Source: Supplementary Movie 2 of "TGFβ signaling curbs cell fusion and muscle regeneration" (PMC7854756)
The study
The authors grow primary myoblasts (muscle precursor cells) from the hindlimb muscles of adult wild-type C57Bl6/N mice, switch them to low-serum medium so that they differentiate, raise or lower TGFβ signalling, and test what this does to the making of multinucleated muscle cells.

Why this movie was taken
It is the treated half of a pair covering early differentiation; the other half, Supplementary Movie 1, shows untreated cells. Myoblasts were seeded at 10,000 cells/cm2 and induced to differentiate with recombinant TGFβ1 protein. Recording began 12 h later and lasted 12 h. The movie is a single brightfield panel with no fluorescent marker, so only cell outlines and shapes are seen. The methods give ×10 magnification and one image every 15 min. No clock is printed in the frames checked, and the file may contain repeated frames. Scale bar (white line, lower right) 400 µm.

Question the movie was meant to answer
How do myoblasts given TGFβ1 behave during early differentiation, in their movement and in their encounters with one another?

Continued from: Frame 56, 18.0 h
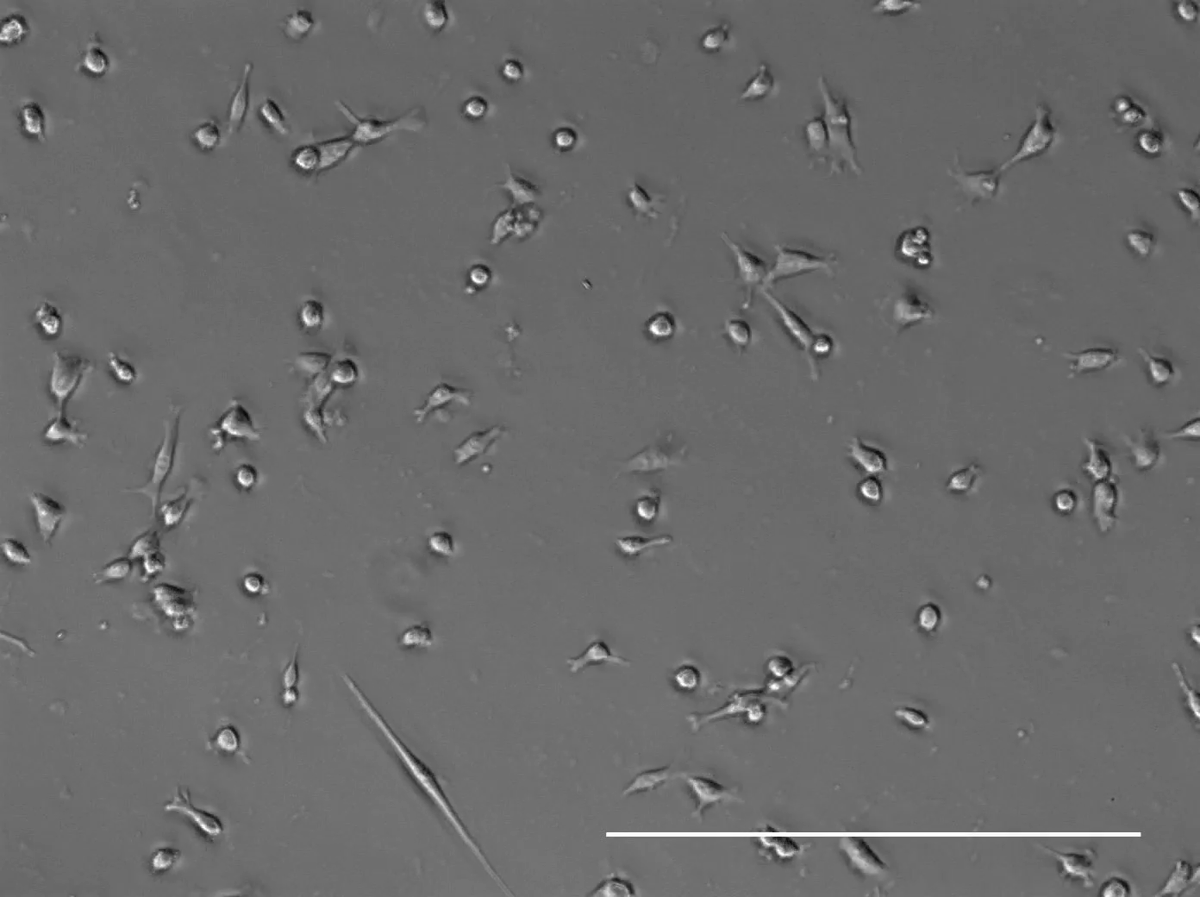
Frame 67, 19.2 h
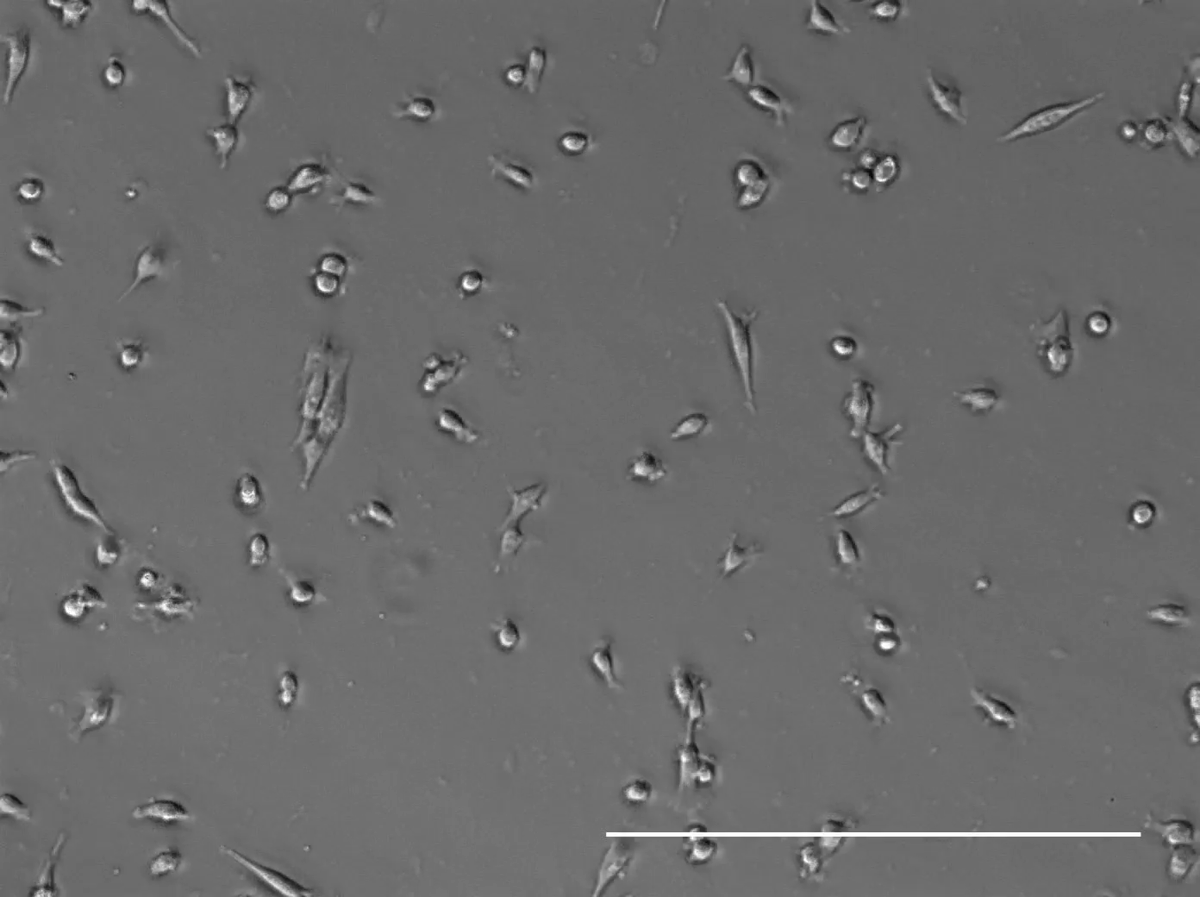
These TGFβ1-treated myoblasts can keep a small group together and align it side by side, so the 18.0 h statement that they do not hold alignment was too strong. On the left, cells tangle at 18.2 h and spread at 18.4 h. By 18.8 h they lie as adjacent spindles, and by 19.2 h they form a tight parallel bundle about 115 µm long. Adhesion probably strengthens along their flanks while they share a polarity axis. A clear boundary still runs lengthwise between them, so I see no evidence of merger. Compact cells strung above the bundle at 19.0 h have come away as a doublet.

End-to-end joins remain weak: a left-edge chain of at least 140 µm at 19.0 h is a short body touching a compact cell by 19.2 h, and chains above it also disperse. The persistent lower-edge cell, about 210 µm in view at 18.0 h, has lost its long form by 18.2 h. A compact cell with a tail running out of the field sits where its lower half lay, so it probably retracted its upper process and contracted before moving away. A spindle at upper right has held its shape since 18.8 h.

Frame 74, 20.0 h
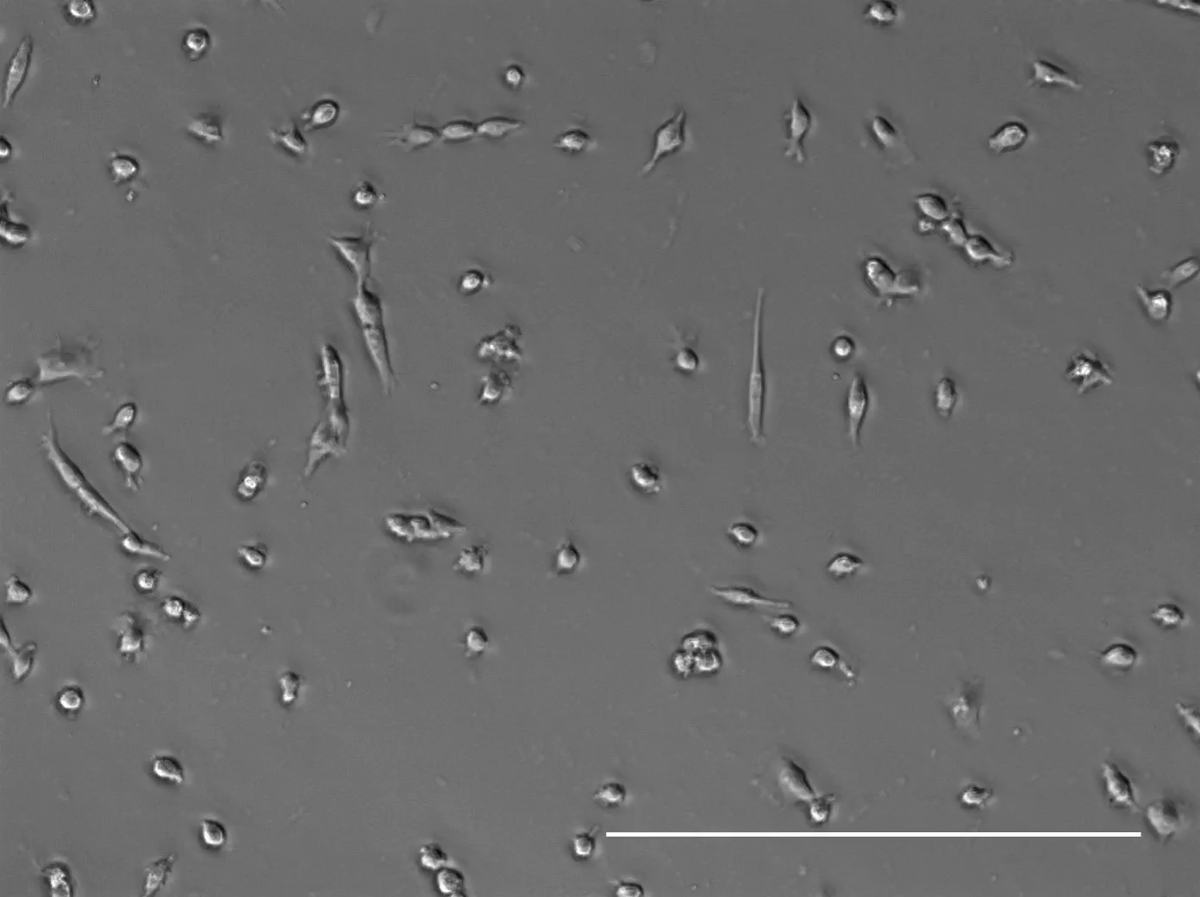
TGFβ1-treated myoblasts are now keeping some contacts for most of an hour, but they exchange neighbours within them and still look separate. In the side-by-side bundle, the cells are joined by a compact cell at 19.3 h, bunch up by 19.6 h, then slide into a narrower column. By 20.0 h a column of about 95 µm remains, with a separate end-to-end pair above it, probably including former members. Adhesion therefore holds cells together without fixing their arrangement.

The left-edge join outlasts my 19.2 h reading of it as weak: the short body and compact cell stay in contact and stretch again to about 135 µm. A waist still separates them, favouring adhesion plus extension over fusion.

The central spindle loses its forked end and lengthens from about 85 to 115 µm, consistent with one protrusion becoming dominant. By contrast, the upper-right spindle holds until 19.7 h and is gone by 20.0 h. At lower centre, a chain gives way to a compact cluster that persists from 19.3 h, showing that cohesion need not bring elongation.

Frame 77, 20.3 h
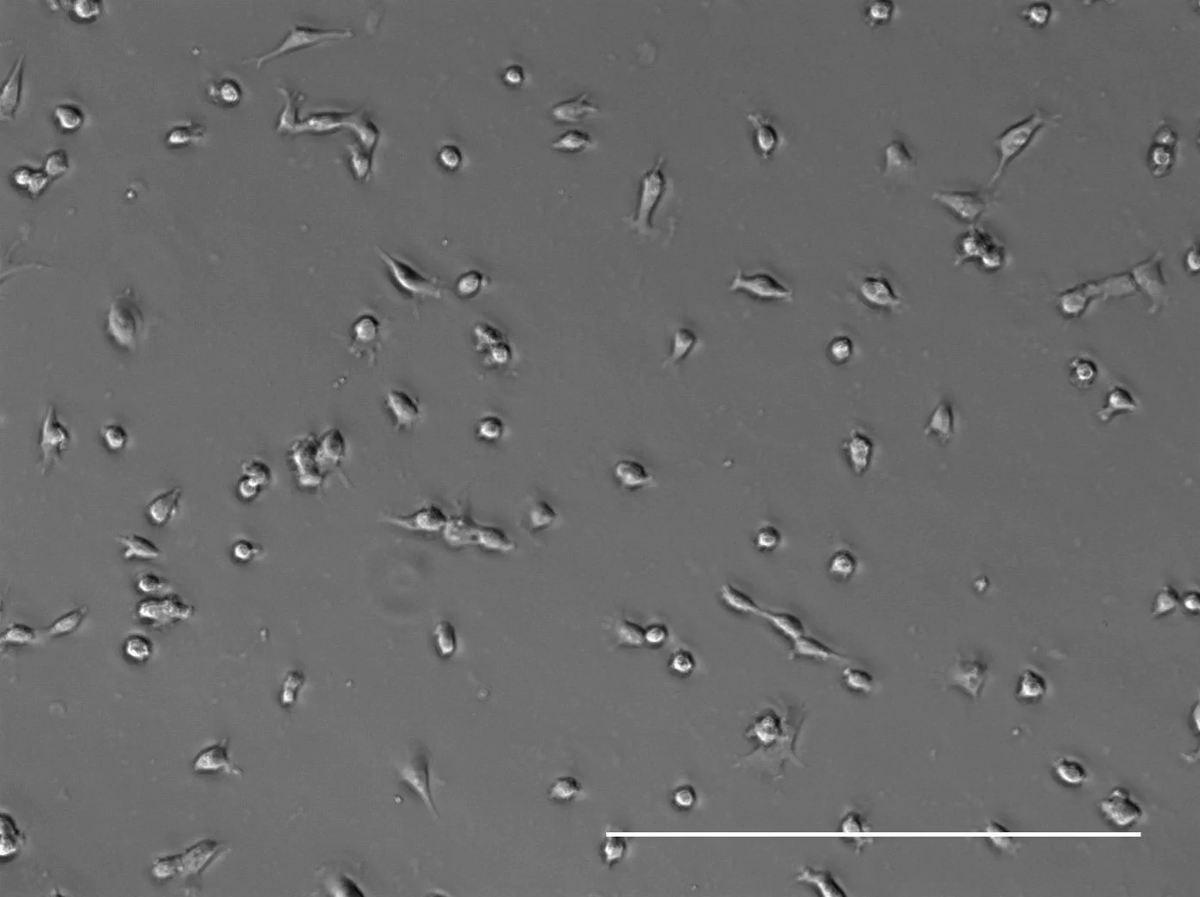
TGFβ1-treated myoblasts now release most of the contacts that had lasted since about 19.3 h, so their cohesion remains reversible. In the side-by-side group, the column holds at 20.1 h while a ruffled cell gathers at its lower end; by 20.3 h only a compact cluster remains. The pair above also comes apart. The left-edge join is lost by 20.1 h, with only a short body there, and the lower-centre cluster loosens into ruffled cells, then disperses. Separation into distinct cells argues against fusion in the pair and cluster.

The central spindle shortens from about 115 to 75 µm by 20.1 h, its lower end withdrawing while its upper tip stays put. A short spindle at that tip by 20.3 h is probably the same cell, contracted by actomyosin after its lower adhesion failed.

Contact still reforms: an upper-right chain of about 160 µm appears at 20.1 h but breaks by 20.3 h, while another of about 115 µm forms below centre with waists between its cells.

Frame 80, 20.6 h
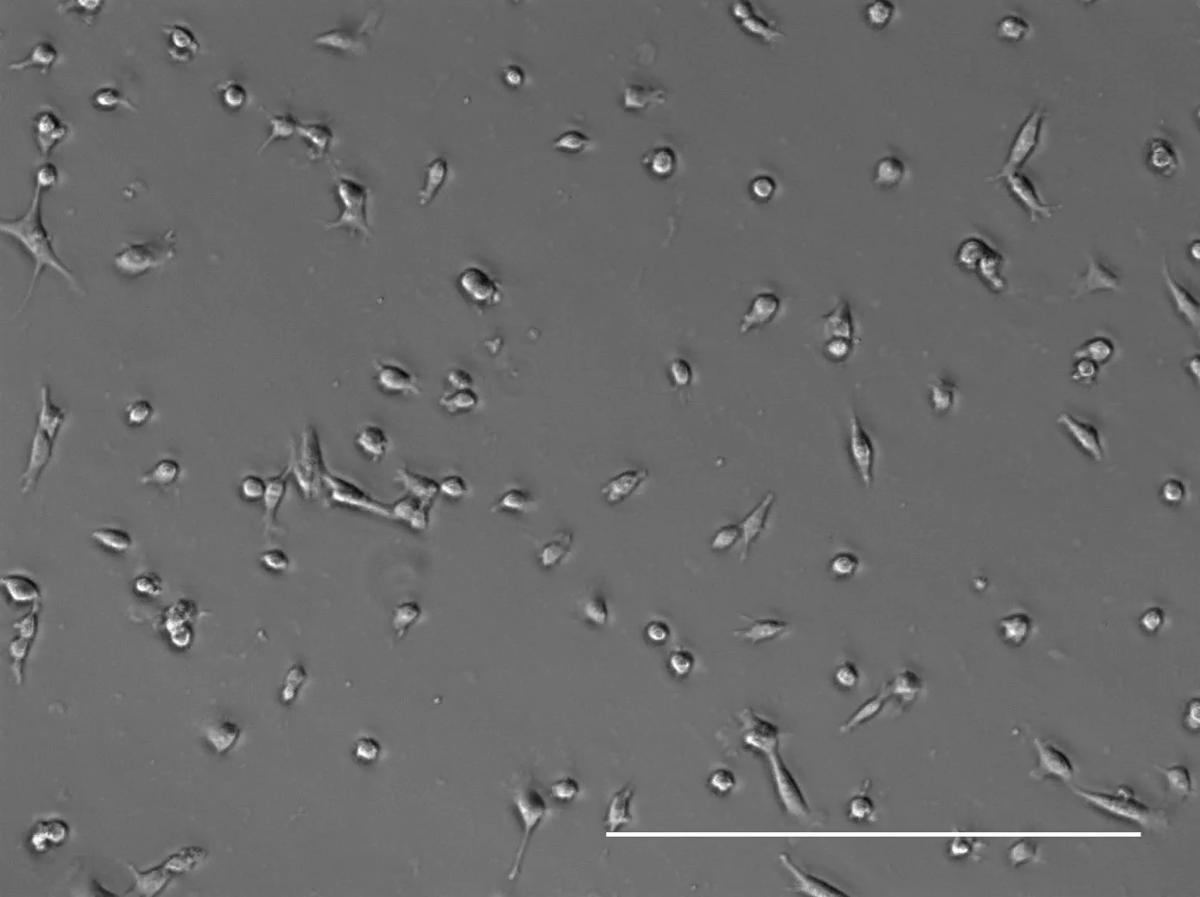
TGFβ1-treated myoblasts rebuild a multicellular contact from the remains of the side-by-side group, so the cells released by 20.3 h have not lost the ability to adhere. The compact cluster opens by 20.5 h into an upright body and an oblique cell, whose narrow process reaches a rounded cell, possibly one from the chain nearby. By 20.6 h smaller cells adjoin both ends, making an assembly about 160 µm across. Protrusion and capture of neighbours probably drive this, and its narrow links and separate bodies give no sign of fusion.

Other joins fail just as quickly. The below-centre chain has dispersed by 20.5 h, and the bent upper-left chain, after its lowest cell stretches, parts into a pair and a forked cell by 20.6 h, suggesting traction overcame a weak junction.

At lower centre, a ruffled, spread cell gives way to two joined bodies, then to a narrow-necked form of about 85 µm. This could be adhesion, overlap or one cell elongating.

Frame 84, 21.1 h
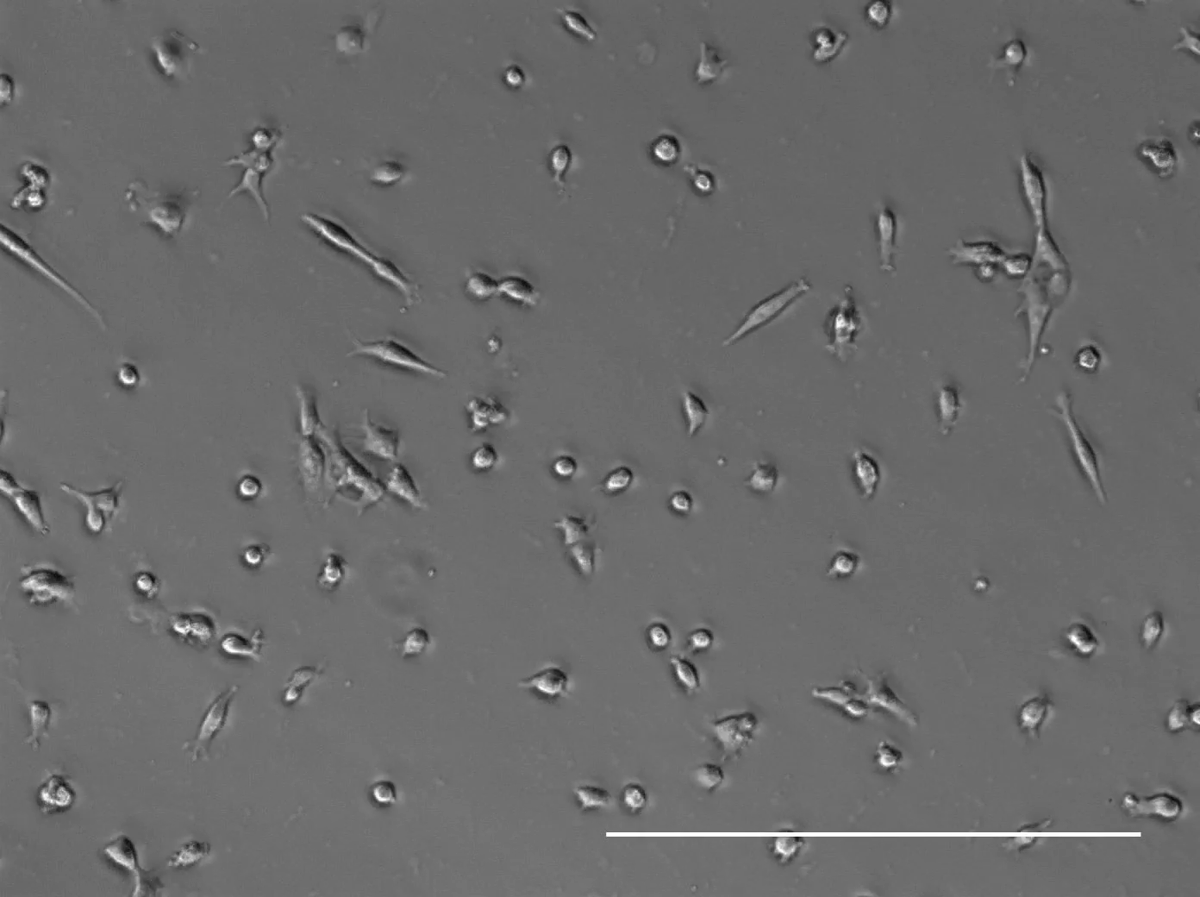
Several TGFβ1-treated myoblasts polarise and lengthen during this interval, so a subset can still organise a spindle axis late in the recording. A compact cell above the left-hand assembly stretches from about 35 to 70 µm, and another right of centre from about 40 to 80 µm. Both have open substrate around them, which points to their own protrusion and adhesion rather than fusion. The branched left-edge cell becomes a single tapered spindle by 20.8 h and keeps it, probably by retracting competing protrusions.

The left-hand assembly persists but rearranges: it loses its rounded cell, closes around a gap by 20.8 h, then spreads as several flattened bodies with visible boundaries. Its members again exchange contacts without evident merger. At upper right, a pair gives way to a chain of about 165 µm, with side neighbours touching it by 21.1 h. A two-bodied form at upper left reaches about 105 µm, its waist favouring an adhering pair. The narrow-necked form at lower centre is gone by 20.8 h, so lasting fusion there is unlikely.

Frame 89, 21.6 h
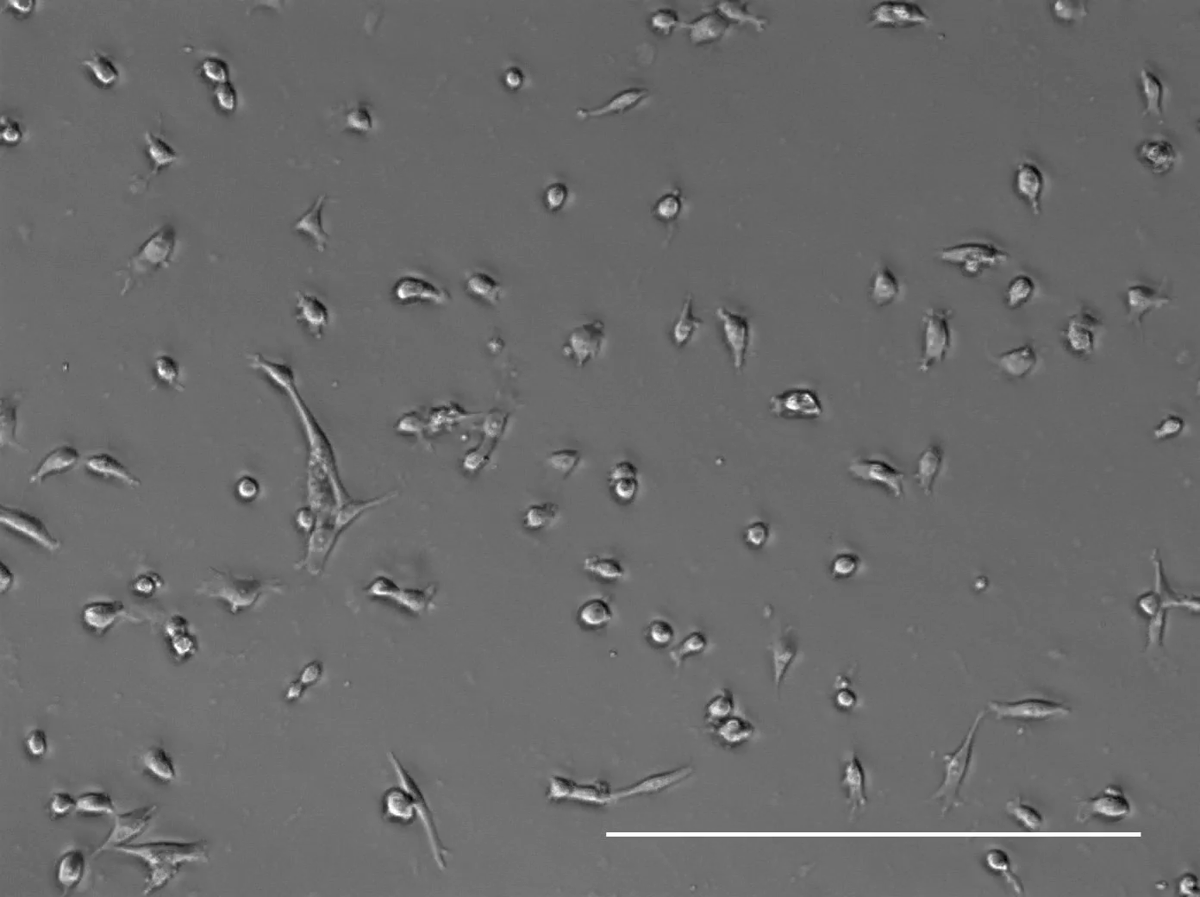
TGFβ1-treated myoblasts in the left-hand assembly now pull into one polarised axis, giving the strongest merger candidate so far. Its flattened bodies gather into a column by 21.3 h, and by 21.4 h the upper cell is drawn out on a narrow neck while a spindle attaches at its side. By 21.6 h a smooth, tapering form of about 175 µm runs from that upper tip into the broad base. The side spindle is no longer distinct, so it may have left, been absorbed or been drawn alongside. Internal outlines and an attached rounded cell remain at the base, so aligned, overlapping cells under shared traction are at least as likely as fusion.

Elsewhere polarity collapses. The upper-right chain breaks by 21.3 h and scatters into compact cells, while the two-bodied form stays stretched until 21.3 h but is gone by 21.4 h. The spindle below it shortens, probably by contraction, and the left-edge spindle is lost by 21.6 h. At lower centre, several cells string together, then a shorter join of about 110 µm remains.

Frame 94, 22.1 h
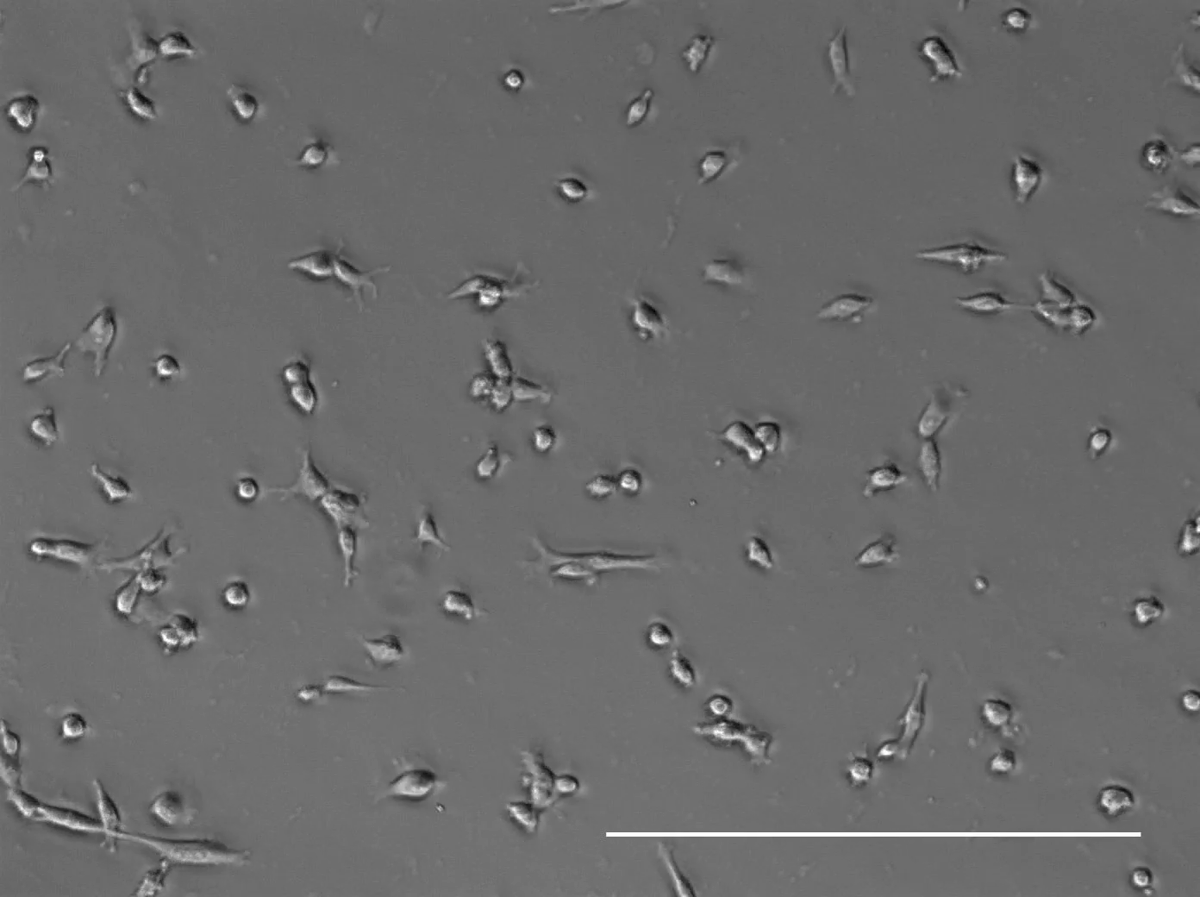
The strongest merger candidate comes apart, so the left-hand TGFβ1-treated cells were adhering and pulling in line rather than fused. By 21.8 h a slim cell of about 90 µm has separated from the flattened base, its lower end touching a different neighbour. It appears to touch the base again by 21.9 h, then its long form is lost by 22.1 h, while the base spreads into a chain of distinct bodies. This settles the 21.6 h uncertainty in favour of alignment and overlap.

Junctions strain elsewhere. At lower centre a spindle is drawn out on a thin process from a compact cluster until 21.9 h; by 22.1 h only the cluster remains, probably because traction broke the link. In the lower-left corner, by contrast, clustered cells string out into a chain over 200 µm long, still with waists and a crossing cell.

A subset still polarises: a central pair gives way to a spindle reaching about 100 µm with a neighbour alongside, and an upper-right spindle lengthens in place from about 50 to 65 µm.

